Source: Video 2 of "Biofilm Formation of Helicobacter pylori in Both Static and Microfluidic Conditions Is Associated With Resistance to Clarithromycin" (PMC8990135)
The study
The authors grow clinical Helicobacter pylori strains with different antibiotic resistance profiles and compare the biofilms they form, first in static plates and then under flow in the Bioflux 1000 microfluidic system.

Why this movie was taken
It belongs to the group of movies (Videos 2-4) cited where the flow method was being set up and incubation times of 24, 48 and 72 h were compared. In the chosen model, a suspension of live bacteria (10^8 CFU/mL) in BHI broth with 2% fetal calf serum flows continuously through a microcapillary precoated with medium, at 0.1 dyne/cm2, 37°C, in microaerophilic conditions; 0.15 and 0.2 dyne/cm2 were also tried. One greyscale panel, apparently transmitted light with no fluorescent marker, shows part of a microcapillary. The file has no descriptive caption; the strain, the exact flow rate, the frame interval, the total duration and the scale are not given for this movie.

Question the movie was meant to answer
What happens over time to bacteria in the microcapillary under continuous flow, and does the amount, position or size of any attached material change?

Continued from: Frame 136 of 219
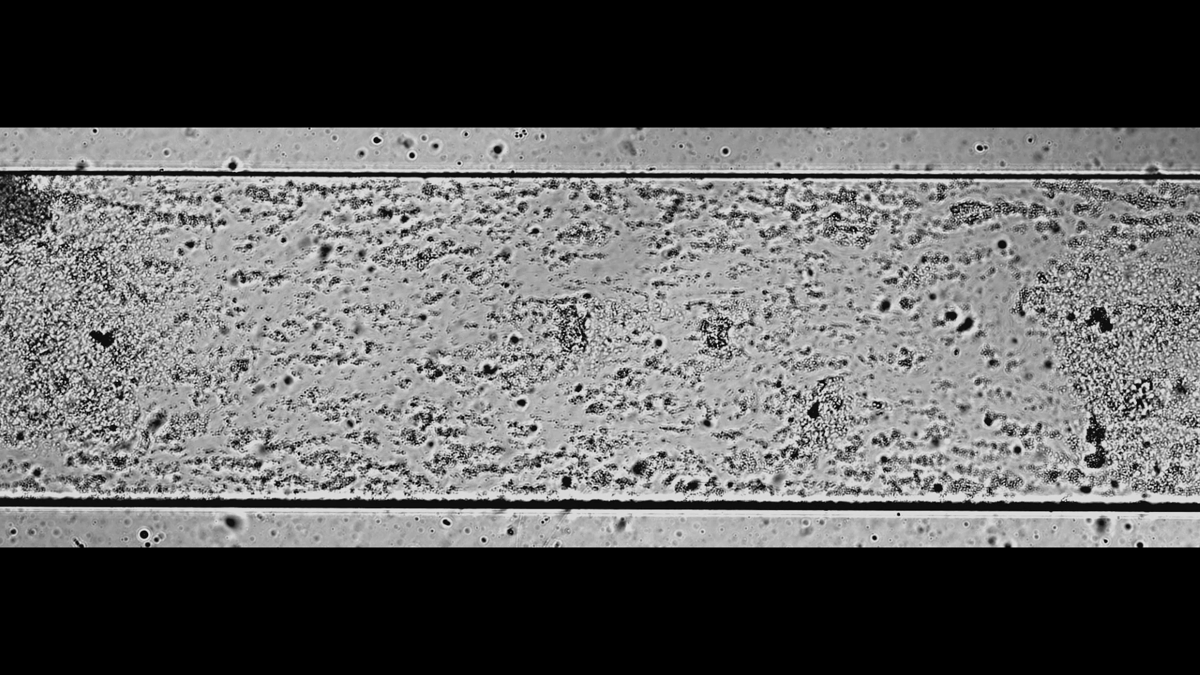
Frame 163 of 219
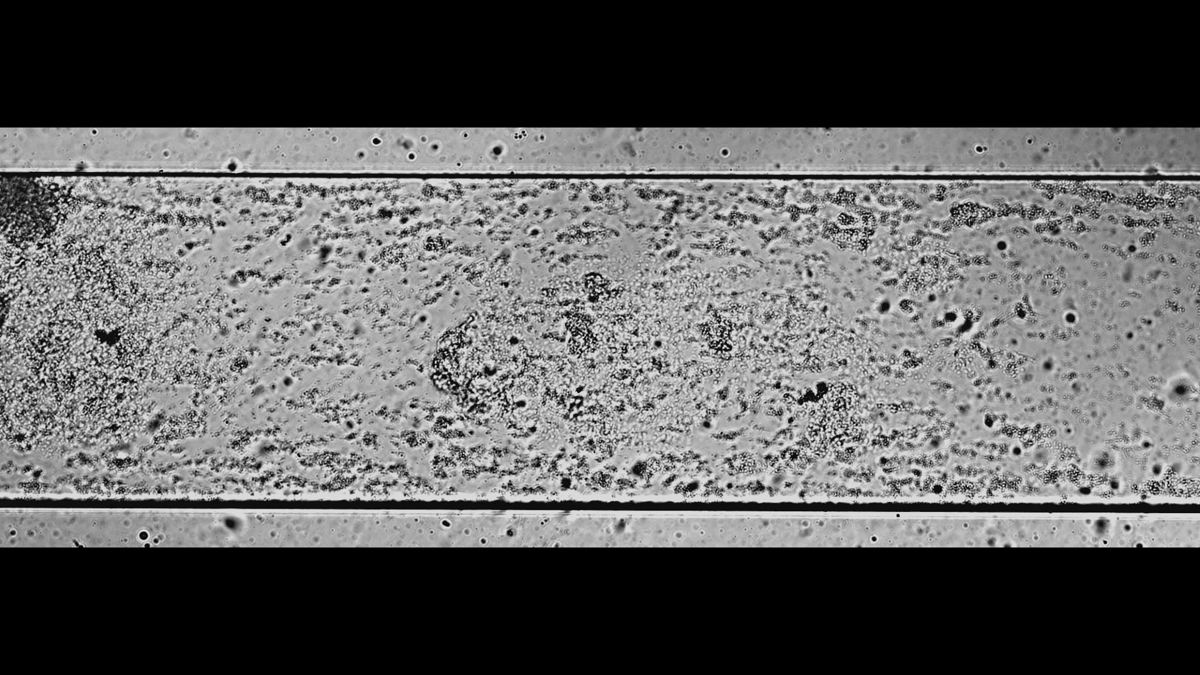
The biofilm now loses cover in one large piece while regaining it elsewhere. The downstream mat first creeps along the channel, its granular cells and dark aggregates moving together, then all but leaves the field from one image to the next. Drag on this layer probably exceeded its wall attachments, so it went as a sheet rather than cell by cell. It did not simply slide off a firm base: most of the older mid-channel strips that lay beneath it go too, leaving about half the cover that was there before the mat arrived, in the form of sparse cells. Clusters close to the side wall, outside the mat, keep their places almost unchanged. The mat had therefore probably bound to the cells below it, and passed its drag on to them. This is the first large-scale loss seen, so retention no longer outpaces removal everywhere.

Fine strands now join a small retained clump to the large haloed particles. They are the first visible hint of cohesive matrix, though their composition is unknown.

In mid-channel, pale granular cells gradually fill the space around the lodged aggregates; a dense, curved aggregate then appears abruptly at their upstream edge, probably delivered by flow and caught there. The inlet-side mat mostly holds, and its wall mass enlarges.

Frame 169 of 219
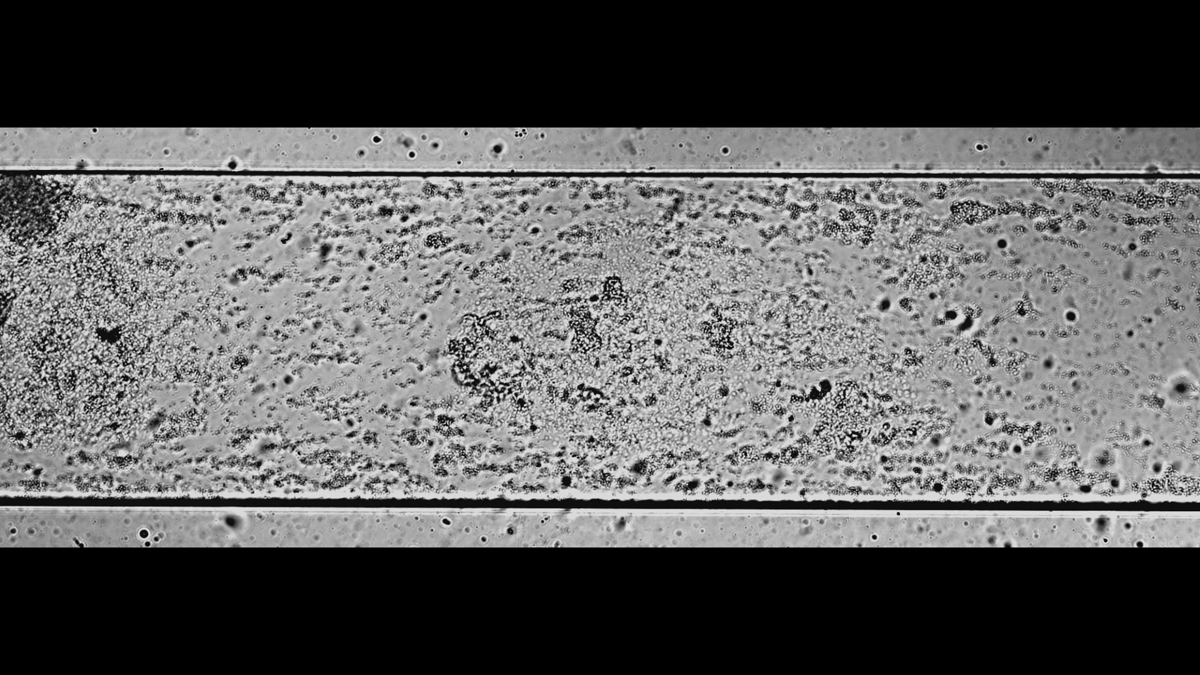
The mid-channel biofilm is yielding to drag as a soft, cohesive layer. The dense curved aggregate creeps downstream, slightly faster late in the interval, and its upstream rim crumples while one arm folds inward. Small dark bodies within and beside it keep their places as it moves past, so this is sliding over fixed points rather than drift of the field. Two smaller aggregates also creep the same way, but others scarcely move, so the layer stretches and shears around unequal anchors.

Meanwhile pale granular cells fill more space around the aggregates, spreading toward one side wall and downstream beyond the dark angular body. Much of this gain could be mat being redistributed; capture and division may contribute. The spread in several directions suggests that drag is not the only process.

The inlet mat hardly changes, and the floor exposed by the earlier loss is not recolonised, although its strands and retained clump persist. Creep also preceded that loss, so this layer may be weakening, but it still holds.

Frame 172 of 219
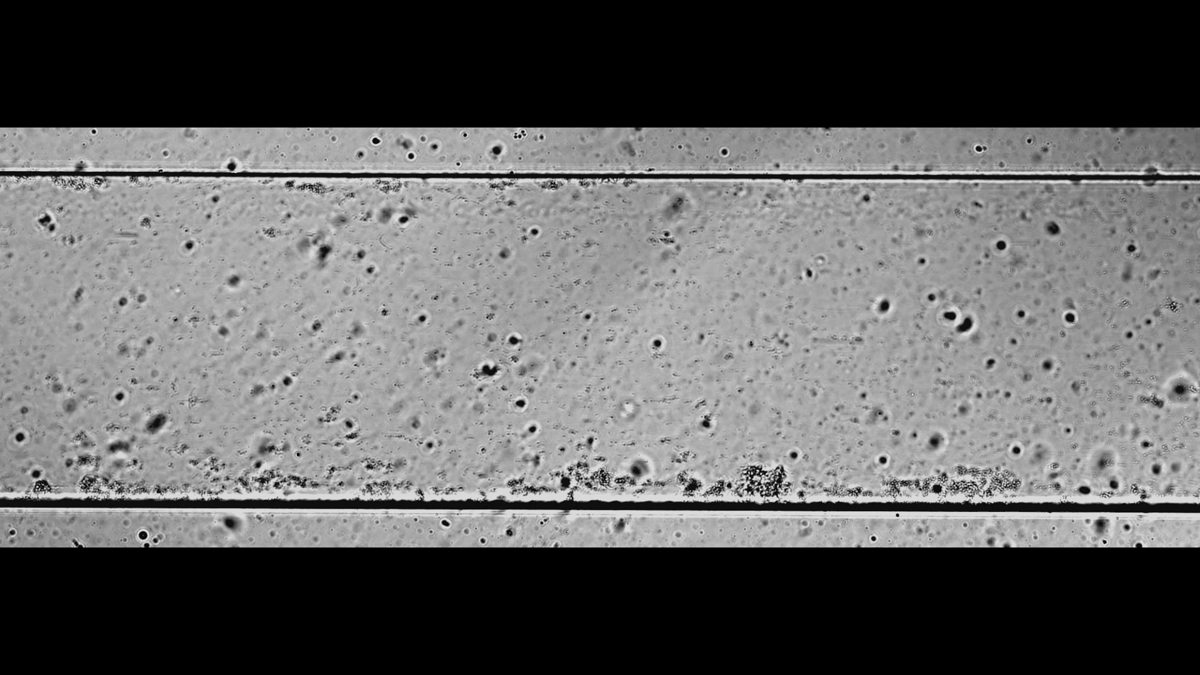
The biofilm has been stripped from almost the whole channel at once: the inlet mat with its wall mass, the mid-channel layer and the older strips that outlasted the earlier loss all go between two consecutive images. Cover falls from about 19% to 3% of the floor, close to the level at the start. Fixed particles inside and outside the channel keep their places, so this is the same field and a real loss.

Simultaneous removal of loosely and firmly held cells suggests a brief mechanical overload, perhaps a flow surge, a passing bubble or a large aggregate dragging the layer away; none is seen. Creep had already hinted at weak anchoring, but programmed dispersal would probably be more gradual and patchy. Two other flow movies of the same study also show abrupt stripping from one image to the next, so it is a recurrent fate of these films rather than an accident of this channel. The interval between the two images is unknown.

Broken clusters remain along both side walls, where shear is probably lower, and more along one. Not all are survivors in place: the densest lies where there were only thin groups before, so it is probably a torn fragment that lodged against the wall. Scattered cells and small groups dot the floor and could seed regrowth. The mid-channel cells held earlier resisted only a smaller load.

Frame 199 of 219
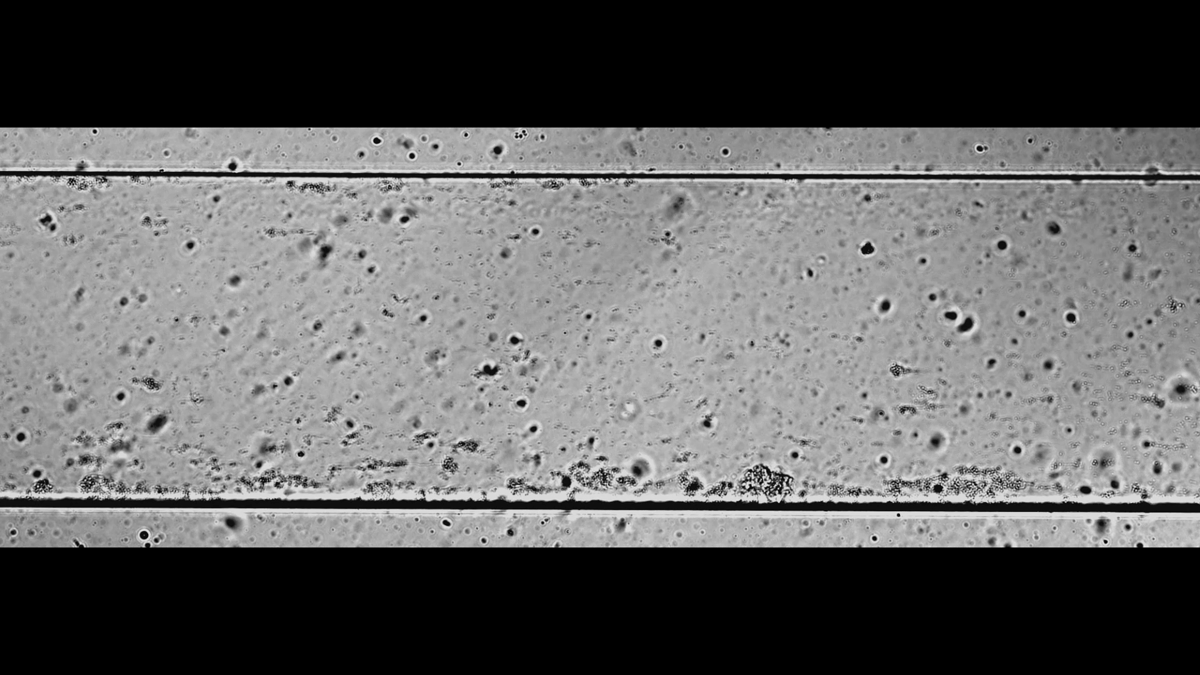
The bacteria are beginning to recolonise the stripped floor, mostly by catching small aggregates, while the surviving clusters along both side walls hold with little net gain. Little changes at first; then a thin string of cells appears mid-channel, and later compact groups lodge beside a fixed particle, near the better-covered side wall and toward the far end of the field. Each arrives between sampled frames while neighbouring clusters barely grow, so capture from the stream fits better than division. Regrowth from surviving single cells is not evident.

Attachment is often temporary: a group that stops beside the paired dark particles slips downstream and leaves only a small remnant, and the mid-channel string holds, then disappears or breaks into fragments. Other groups stay, probably where a particle or the slower fluid near the wall shelters them. The densest wall cluster rearranges from a blocky to a rounder, looser outline, but remains anchored. Supply and adhesion therefore still operate after the loss, though cover remains far below its earlier level.

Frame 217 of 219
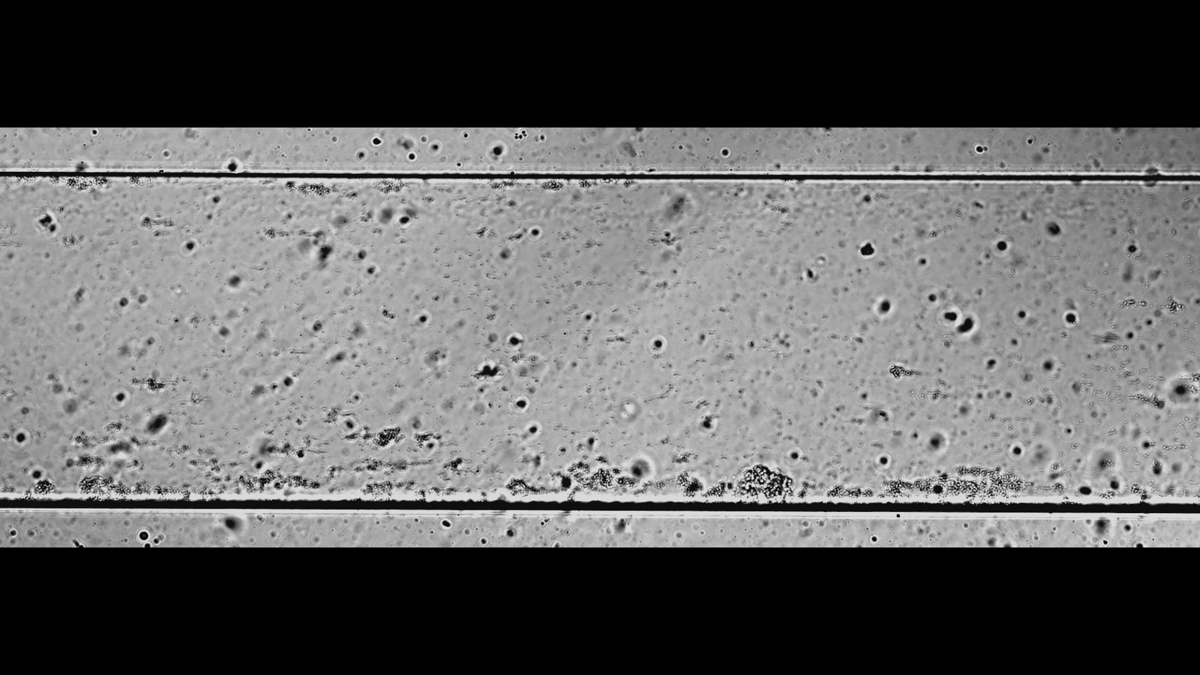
The bacteria are still turning over small aggregates, but captures and losses now roughly cancel, so the channel ends with no net gain over this interval and far below its earlier cover. Early on, a dense group near the better-covered side wall vanishes while its neighbours stay, and one of a pair of small clusters farther inward shifts and then leaves. A small group catches on two dark particles toward the inlet, is drawn out downstream of them, and is gone in the next image. Later, a knotted aggregate appears at once on a strip of cells beside a haloed particle, then rounds into a more compact oval as it shifts slightly downstream. That speed favours delivery by flow, with the existing cells probably giving it something to bind.

Held groups also deform under drag: a compact cluster tilts into an oblique wedge and later shrinks, while several others gain thin tails on the same side, probably cells drawn out or caught in the wake. The dense side-wall clusters scarcely change, and a few new groups collect toward one end of the field.

Attachment thus remains dynamic, but neither division nor viability is demonstrated.

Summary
*H. pylori* cells settle from the flowing medium, hold one another and build a biofilm whose cover depends on capture, probable division and loss to drag. At frame 1 the channel holds scattered curved rods. By frames 10-22 anchored groups lengthen along the stream and merge near both side walls, where shear is probably weakest. They thicken until about frame 49, when dark cells cover roughly 19% of the floor, then plateau and slip slightly by frame 76. From about frame 91, loose mats of pale, rounded bodies and dense aggregates appear too abruptly for local division, so the stream probably delivers them. These layers creep, deform and spread over older clusters. One mat leaves at frame 151 and takes most of the mid-channel strips beneath it, while other mid-channel cover continues to build until frame 169. Between two consecutive images (frames 169 and 172) cover drops from about 19% to 3%, probably by mechanical detachment. By frame 217 wall clusters and a few newly captured groups remain, with almost no recovery. Elapsed time is not stated. Each image is held for three frames, giving 73 image slots here and 25 in a companion movie, so hourly images over 72 and 24 h are likely; a few slots repeat the previous image.

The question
The movie answers partly. Attached material clearly changes in amount, position and size: single cells (frame 1) become streamwise patches (frames 10-22), broader clusters (frame 49) and extensive mats (frames 91-169), then mostly vanish (frame 172) and recover little (frames 199-217). Gain begins across the channel but is strongest along the side walls; later mats fill the inlet end and mid-channel. The final cover is far below its peak and is greatest beside one side wall. Fixed particles confirm that this is the same field. Two other flow movies of the study follow the same course, filling, receiving aggregates and then losing most cover from one image to the next, so late stripping is not peculiar to this channel. If images are hourly, cover peaks within the first 24 h and the main loss comes after 48 h, which would make 72 h a poor single end point; this is an inference. The movie cannot separate growth from capture, show viability or matrix composition, explain the main loss, or compare flow rates.

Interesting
1. Mats creep and fold before they detach, and the first to go carries older cells with it (frames 130-172), suggesting a soft, cohesive layer bound to the cells below and weakly to the wall. I am fairly confident about cohesion, but not about its cause. In other work proteinase K degrades *H. pylori* biofilm at any stage and DNase only early (PMC7766044), so tracking creep during stepped shear with each enzyme would test whether protein or extracellular DNA supports it.

2. After the main loss, attached clusters remain mostly at the side walls, more along one (frames 172-217). Corners could be shear refuges that seed regrowth, but the densest cluster appears only with the loss and is probably a lodged fragment. Retention is clear; the cause and the asymmetry are uncertain. Flow mapping with tracer beads and channels of different cross-section would test this.

3. Pale, rounded bodies form the late mats while neighbouring dark cells keep their contrast (frames 91-169). They could be coccoid cells, which dominate *H. pylori* biofilms after prolonged culture and are linked to tolerance (PMC7766044), or simply cells at another height or on end. My confidence in coccoid conversion is low. Z-stacks, membrane and viability dyes, and electron microscopy of recovered mats would distinguish these.

